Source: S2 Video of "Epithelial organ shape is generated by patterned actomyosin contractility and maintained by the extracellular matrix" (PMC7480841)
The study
The authors combine imaging of larval wing discs with a subcellular computer model to separate the contributions of actomyosin contractility, extracellular matrix (ECM) and cell adhesion to the disc's cross-sectional profile along the anterior-posterior axis. The disc has a layer of thin squamous (peripodial) cells and a layer of tall columnar pouch cells, with their apical surfaces facing each other, joined by marginal cells at the sides; ECM lines the outer, basal surfaces.

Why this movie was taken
It is the experimental perturbation movie. A live cultured disc, 96 h after egg laying, is seen in cross-section along its major axis, stained with CellMask (membrane dye; single grey channel). From the caption and text, the treatment is most likely collagenase (digests ECM) plus the ROCK inhibitor Y-27632, 1 mM (reduces actomyosin contractility); the text also cites this movie near the collagenase-only experiment, so this is not fully certain. One panel, 49 frames; no labels, clock or scale bar. Genotype, frame interval and layer orientation are not stated. Straight vertical streaks in the last frame may be an image-processing artefact.

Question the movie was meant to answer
Does the disc's cross-sectional shape, or the arrangement of its cell layers, change under this treatment, and if so how?

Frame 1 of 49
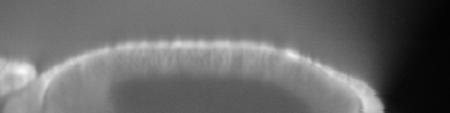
The wing disc is a flattened epithelial sac whose tall columnar pouch cells will form the wing blade, covered by a thin squamous peripodial layer. The layers face each other apically across a narrow lumen, and marginal cells join them at the sides. In epithelia like this, myosin II pulls on cortical actin, adhesion passes that tension between cells, and the basal ECM constrains the surfaces. Curvature reflects their balance, but may also be stored in the ECM or in the cells' own shapes. Digesting ECM, probably while inhibiting ROCK to lower myosin activity, tests which of these holds the shape.

At the start the disc is a continuous, smooth dome, flattest at its centre and bending steeply at both flanks. CellMask outlines an unbroken bright convex surface, with fine striations beneath it that are probably the lateral membranes of tightly packed columnar cells. The bright rim is probably the peripodial layer pressed against the pouch's apical surface, which would make the concave side basal. Over the pouch the two layers cannot be told apart, but a faint dark slit at the base of one flank, where the rim thickens into the marginal fold, is probably the edge of the lumen. Nothing is visibly torn or detached, but ECM and myosin are unlabelled and the time since treatment is unknown, so this is a reference shape, not necessarily an untreated one.

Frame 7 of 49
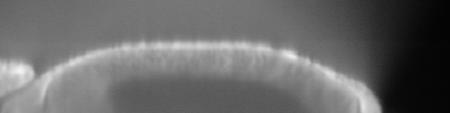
The disc is holding its domed profile: the columnar layer keeps its height, the centre stays flat, and both flanks still bend steeply. The membrane-rich convex rim also remains continuous, with no gap opening over the pouch. The only consistent lateral change is slight: the marginal fold draws in toward the pouch by roughly 1% of the disc's width, while landmarks on the crown stay in place. The neighbouring tissue shifts away from the disc at the other end. Sideways drift would have carried the crown along, so the marginal shift is probably a small movement of the flank itself, or a slight change of section; the whole profile's small descent is better read as drift. The striations under the rim vary from frame to frame without a trend, so they give no evidence that cells are shortening or rearranging.

If the drugs are already acting, this stability argues against the curvature depending solely on tension that must be continually renewed. Published work agrees: ROCK inhibition alone left the shape of cultured wing discs unchanged (PMC9984492). But the frame interval and the time of drug addition are unknown, so collagenase may simply not yet have digested enough basal ECM to release the shape.

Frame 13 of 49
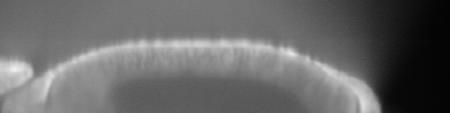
The disc still holds its dome, with no sign that the epithelium is unbending or that its layers are parting. The columnar layer keeps its height, both flanks stay steep, and the rim stays continuous over the pouch. The crown rises very slightly, which is probably sample drift. At the end beside the neighbouring tissue, though, the bright fold and the rim landmarks on that flank move a little toward the pouch while the neighbouring tissue moves slightly away. Those opposite movements cannot be drift, so this flank is now drawing in a little, as the marginal fold did earlier, although a small change of section is still possible.

The rim offers a useful internal check on the other flank. A bright patch and a small notch there can be followed throughout, and their spacing barely changes, so the surface membranes at that spot are not measurably stretching, contracting or sliding past one another. The shoulder next to the marginal fold may be slightly more pronounced, but this is too small to call bending.

Continued stability of the overall shape makes a rapid elastic release less likely over this interval. It cannot distinguish a shape stored in the cells from one still held by undigested ECM, since neither matrix loss nor myosin inhibition is reported here.

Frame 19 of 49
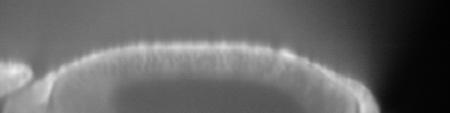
The disc still keeps its domed shape and its layers have not visibly separated, but it is very slowly becoming narrower. The marginal fold and the bright fold at the other end each move a little further toward the pouch, so the disc is now about 2 to 3% narrower than in the first frame, while the crown barely shifts sideways. The whole profile also sinks slightly, more at the crown than in the neighbouring tissue, and that part is probably mostly sample movement. The columnar layer's convex and concave boundaries descend by about the same amount, so cell height is essentially unchanged.

The bright patch on the flank becomes more prominent and lies slightly nearer the pouch centre, and rim landmarks on the opposite flank have also crept inward, so this fits a slight drawing-in of both flanks better than a local rearrangement. Mild contraction of the epithelium or of its surrounding ECM could probably do this, and so could handling, culture or a gradual change of section.

Any loss of matrix or myosin tension, neither of which is reported here, has therefore not yet released the dome; if anything it is marginally tighter.

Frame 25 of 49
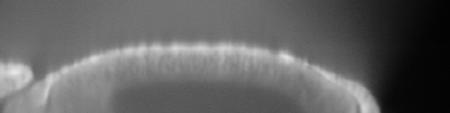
The disc keeps its dome and its layered arrangement, and its slow narrowing comes to a halt. Both ends of the epithelium are now almost still, leaving the disc about 2 to 3% narrower than at the start. The central pouch sinks slightly, with its convex and concave boundaries moving together, so the columnar cells have kept their height. The neighbouring tissue sinks less, so only part of this is sample drift.

Both flanks descend slightly further than the crown, by similar small amounts and gradually rather than in a jump, so the dome becomes a little more rounded. This is the opposite of unbending, and because it is two-sided it is not a tilt. The shoulder beside the marginal fold looks slightly more distinct, which could be an early local bend, but it is too small to be sure. Slight yielding of the flanks could probably cause this, as could a small change in the plane of section. The patch and notch keep nearly the same spacing and the rim stays continuous, so there is no clear sign of layers sliding or detaching.

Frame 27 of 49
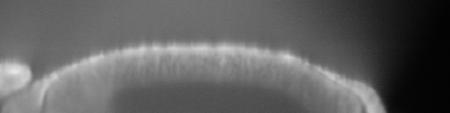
The disc is now spreading at its margins, the first clear reversal of its earlier slow narrowing. Both ends of the epithelium move outward in opposite directions: the marginal fold shifts away from the pouch, and at the other end the bright fold beside the neighbouring tissue moves outward. Most of this comes in one late step, which returns the disc to about its starting width. Opposite movements cannot be sample drift. Landmarks on the central rim stay in register and the columnar layer keeps its height, so the widening lies in the flanks, where the shoulder is also more drawn out.

Weakened basal ECM, perhaps with lower myosin tension, could probably let the flanks relax outward while the pouch stays coherent; in other wing discs, collagenase enlarged the cells' basal areas and cut basal tension about threefold (PMC6218478). A shift to a wider optical section could look similar, and the abruptness keeps that open. The rim remains continuous over the pouch, but the narrow dark slit between the layers on the marginal flank is somewhat clearer, so the apical surfaces may be starting to part there.

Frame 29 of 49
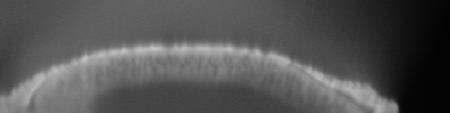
The disc is now flattening from its flanks inward. Both margins keep moving outward over successive frames, so the spreading is no longer a single step and a one-off shift of the optical section becomes less likely. The hollow beneath the pouch widens while the crown barely moves and central cell height stays nearly constant, so the flank epithelium is mainly unbending rather than the pouch thinning. At the same time the neighbouring tissue pulls away from the disc and leaves the view within two frames, so whatever held the disc against it is probably giving way too.

The flank by the marginal fold has sagged into a concave shoulder, and the fine dark line between its outer layer and the columnar cells reaches further toward the pouch centre. This is probably the lumen between the peripodial and pouch apical surfaces. The outer layer looks thicker and lumpier on both flanks, as if flat cells were bunching or rounding up, probably because digested ECM no longer holds them stretched. Tissue folding into the section could look similar.

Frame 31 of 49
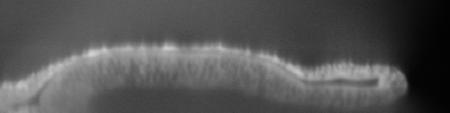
The flank by the marginal fold now swings upward until it lies almost flat, reversing its earlier descent, so simple relaxation or sagging no longer explains it. The outward spread of this margin stalls by frame 31, while a sharp concave bend forms between it and the pouch and moves toward the pouch. The crown stays in place, but the concave boundary beneath it drops, so the two layers together are about 15% thicker there. Part of this belongs to the outer layer, because a fine line now separates it from the pouch's own apical surface; the columnar cells may also be lengthening, or the section may have tilted.

The lumen opens into a clear slit closed by a blunt wall of marginal cells, which supports the apical-to-apical arrangement inferred earlier. The outer layer above it is now thick, with palisade-like striations, as if peripodial cells have shortened laterally and grown taller. The opposite flank also lifts, but less.

This is the start of a curvature reversal. With the ECM gone, basal columnar surfaces can probably expand while apical myosin or the shortening peripodial sheet pulls the margin up. Other work favours apical myosin: collagenase alone inverted discs of this age, but adding ROCK inhibitor left them flat, and the peripodial contribution was judged negligible (PMC9984492). If ROCK is inhibited here, some contractility may remain.

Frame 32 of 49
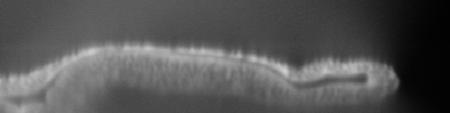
The margins have switched from spreading to drawing in, and both flanks are curling toward the peripodial side. The marginal fold moves toward the pouch while the edge of the lumen beside the opposite flank shifts inward by a similar amount, so the convergence is not sample drift. Between the marginal fold and the pouch, the concave bend deepens and moves further inward. The pouch crown also tilts, dropping on that side and rising slightly on the other.

The lumen widens at the bend and continues over much of the pouch as a fine dark line, making the peripodial layer clearer as a separate sheet. Near the opposite flank another open slit appears beneath a thickened outer layer, so both sides are now deforming similarly. The marginal wall stays closed, with no visible tear.

The apical side of the disc is therefore shortening relative to the basal side. The thickened peripodial layer is probably shortening as its cells grow taller, but contraction of the columnar cells' apical surfaces, or expansion of basal surfaces freed from ECM, would curl the margins the same way. The paper's model gives similar upturned margins when ECM and basal contractility are removed, with no peripodial pull needed to see it as the cause. A tilted section could explain part of this one-frame jump.

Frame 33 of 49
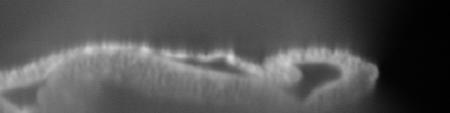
The two epithelia are now peeling apart at their apical faces while the margin keeps folding in over the pouch. Beside the marginal fold, the slit-like lumen balloons into a deep cavity as the columnar layer buckles downward and the marginal cells move sharply toward the pouch. A second pocket opens over the pouch flank beneath a thin, wavy strip of peripodial layer, and the lumen at the opposite flank also widens. Between the two pockets the layers still touch, and a thick, rounded lobe of the outer layer bulges into the cavity.

That contrast suggests peripodial cells are bunching near the margin, while the strip over the pouch is slack or buckled. A slack strip cannot be pulling, so the peripodial sheet is not shortening as one; either it recoils only near the margin, or it is being compressed as the columnar layer curls beneath it. In both cases apical contact fails where the sheets no longer match in length. No clear tear is visible, but so large a one-frame change could partly reflect a shifted section, and fluid redistributing from other planes could also inflate the lumen.

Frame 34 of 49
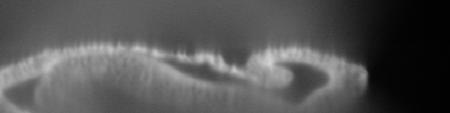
The margin keeps drawing in over the pouch, and the outer, probably peripodial, sheet is buckling under that convergence. The marginal tip and the cavity wall behind it move inward by similar amounts. The pouch edge beside the opposite lumen shifts the same way, but only about half as far, so the disc is truly shortening even if some of the movement is a shift of the whole section. The thick lobe beside the cavity becomes longer and more sharply rounded. A notch deepens and moves inward where the strip over the pouch dips to meet it, suggesting that the sheet is being folded inward.

The strip itself is lumpier and locally thicker, so its cells are probably bunching too, and compaction is no longer confined to the margin. Beneath it the columnar layer sinks into a broader trough and the second pocket enlarges markedly, whereas the marginal cavity mostly moves inward and grows less. The layers still touch at the lobe, and the margin remains closed. Loss of basal ECM could probably allow this compaction, but ECM and tension are not measured here.

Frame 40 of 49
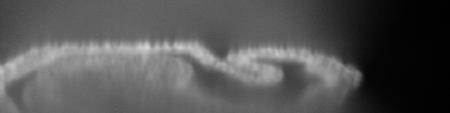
The peripodial sheet is compacting into a thick, coherent layer and folding into the lumen while the columnar pouch separates from it. The slack, wavy strip smooths and thickens first, by about frame 36; its cells have probably become cuboidal. It now runs continuously into the lobe beside the margin, so that lobe is probably a tuck of the peripodial sheet, with the outside notch as its crease.

Below it, the columnar layer sinks until the last apical contact under the lobe opens and the two pockets appear to join, a slower change around frames 37 to 40. The pouch's apical surface meanwhile turns from a gentle slope into a steep, rounded shoulder that advances toward the margin, while its opposite edge narrows the other lumen. The columnar epithelium is therefore bulging and bending more sharply, not relaxing flat.

The marginal tip is nearly stationary from about frame 36, so inward convergence of the margin has slowed. A sheet that smooths as it thickens is probably shortening by itself, either by elastic recoil after matrix digestion or by residual myosin contraction; CellMask cannot tell which, and section tilt could contribute.

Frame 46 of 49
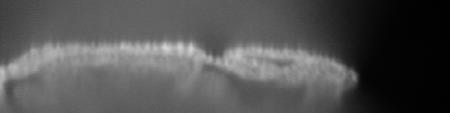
The margin and the folded peripodial lobe are closing on each other, cutting the lumen into smaller spaces. Tissue from the marginal wall advances across the cavity while the lobe's tip stays nearly still. The two meet around frames 43 to 44, leaving only a small, narrowing pocket under the outer layer. The lower band then runs unbroken from lobe to margin, with a mottled texture that suggests rounded, tightly packed cells. The outer tip retracts only slightly, so internal infolding dominates over whole-disc shortening. Contact is clear in this section, but fusion is not shown.

The strip bridging the notch thins into a narrow neck, probably stretched between two compacting regions. Under it, the upper part of the pouch's rounded shoulder fades and stops advancing, but deeper down a fainter rounded edge of tissue pushes on beneath the neck toward the margin in every frame from about 43, filling much of the remaining lumen. The opposite lumen also narrows. The columnar bulge is therefore probably still growing at depth, although this edge could be another part of the pouch entering the optical section.

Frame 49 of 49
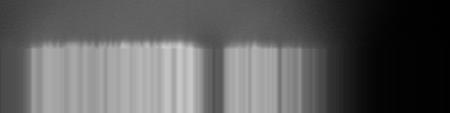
The disc's outer form has almost stopped changing, and its compacted, folded architecture persists. Through frame 48 the marginal tip stays nearly in place, the thick outer layer keeps its height, and the narrow neck still bridges the notch without breaking. The slit between the outer layer and the infolded lobe remains open. Inside, the faint rounded pouch edge beneath the neck still creeps toward the margin, so the columnar bulge has not quite settled. In frame 49 only the topmost tissue was recorded: its peaks stay in register, but everything deeper is a repeated bright streak, not cell elongation.

Overall, the disc held its dome while narrowing very slightly, then spread briefly, curled at its margins and partly separated its layers, while the probable peripodial sheet thickened and folded. That sequence is consistent with basal ECM keeping the disc bent toward its basal side and the peripodial sheet stretched. In published discs of this age, ECM loss with active myosin inverts the curvature, whereas ECM loss with ROCK inhibited leaves the layers flat (PMC9984492). The curling here is closer to the first, so myosin was probably not fully silenced, if the inhibitor was present at all. Without marked ECM or myosin, or single-drug controls, this movie cannot separate their contributions.

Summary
The wing disc is a flattened epithelial sac. Cell contractility, adhesion and basal ECM can each shape it, and CellMask shows only its membranes. The frame interval is unknown, so times are frame numbers.

Through about frame 25 the disc held its dome with constant columnar height, while both flanks drew in very slowly, by about 2 to 3% of its width. Around frames 27 to 29 both margins spread outward and the neighbouring tissue pulled away. By frame 31 one flank had swung up almost flat, the outer, probably peripodial, layer had thickened, and a slit-like lumen had opened. From frames 32 to 34 the margins drew inward, the lumen ballooned into pockets, and the outer sheet buckled. By frame 40 that sheet had compacted and folded into the lumen, and the pockets appeared to join. The fold met the marginal tissue around frames 43 to 44. The outline had nearly stopped changing by frame 48, while the pouch still bulged slowly inside.

The curling probably reflects basal surfaces freed from ECM while apical myosin, the shortening peripodial sheet, or both kept pulling, but neither force nor matrix was measured.

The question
Yes: both the cross-sectional shape and the layer arrangement change. The smooth dome of frames 1 to 25 loses its steep flank by frame 31, then becomes a shorter, folded profile with partly separated layers in frames 34 to 48. It does not simply relax flat: the margins curl toward the probable peripodial side, a partial reversal of curvature, while the pouch stays bent.

The movie shows the change clearly but answers how it arises only partly. The treatment is not certain, and there is no untreated or single-drug control, so ECM loss, reduced contractility and culture damage cannot be separated. In a similar published experiment, collagenase alone inverted discs of this age, collagenase plus ROCK inhibitor flattened them, and ROCK inhibitor alone did little (PMC9984492). The result here resembles ECM loss with some contractility remaining. Section shifts may exaggerate the jumps at frames 32 to 33. Frame 49 records only the topmost tissue.

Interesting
1. The disc resists for about half the movie, then deforms quickly. ECM may have to fall below a threshold before it yields. Alternatively, the early frames may precede the drug: the background haze drops by about a quarter between frames 27 and 30, which could mark a change of medium, although departing neighbouring tissue could also cause it. Imaging tagged collagen IV (Viking-GFP) with a marked addition time would test this.

2. The outer layer changes from a thin rim to a thick, palisade-like sheet (frames 31 to 40). Peripodial cells may be flat only while ECM holds them stretched, and become cuboidal when released. I am moderately confident of the thickening, less so of the cell identity, since tissue folding could mimic it. Whether this sheet drives the curl is doubtful: it is slack over the pouch at frame 33, and other work judged its mechanical role negligible (PMC9984492). A peripodial membrane marker with 3D segmentation, plus cutting the sheet before collagenase, would test it.

3. The margins spread before they curl inward, and the layers then peel apart. In the paper's model, which keeps apical adhesion, loss of ECM and basal contractility also spreads and upturns the margins, but the layers stay joined. The spread may therefore come from basal release of the pouch, and the later folding from failed apical contact or fluid shifting in the lumen. I have low confidence in this split. Layer-specific expression of a matrix metalloproteinase and full-volume imaging with a lumen dye would separate them.

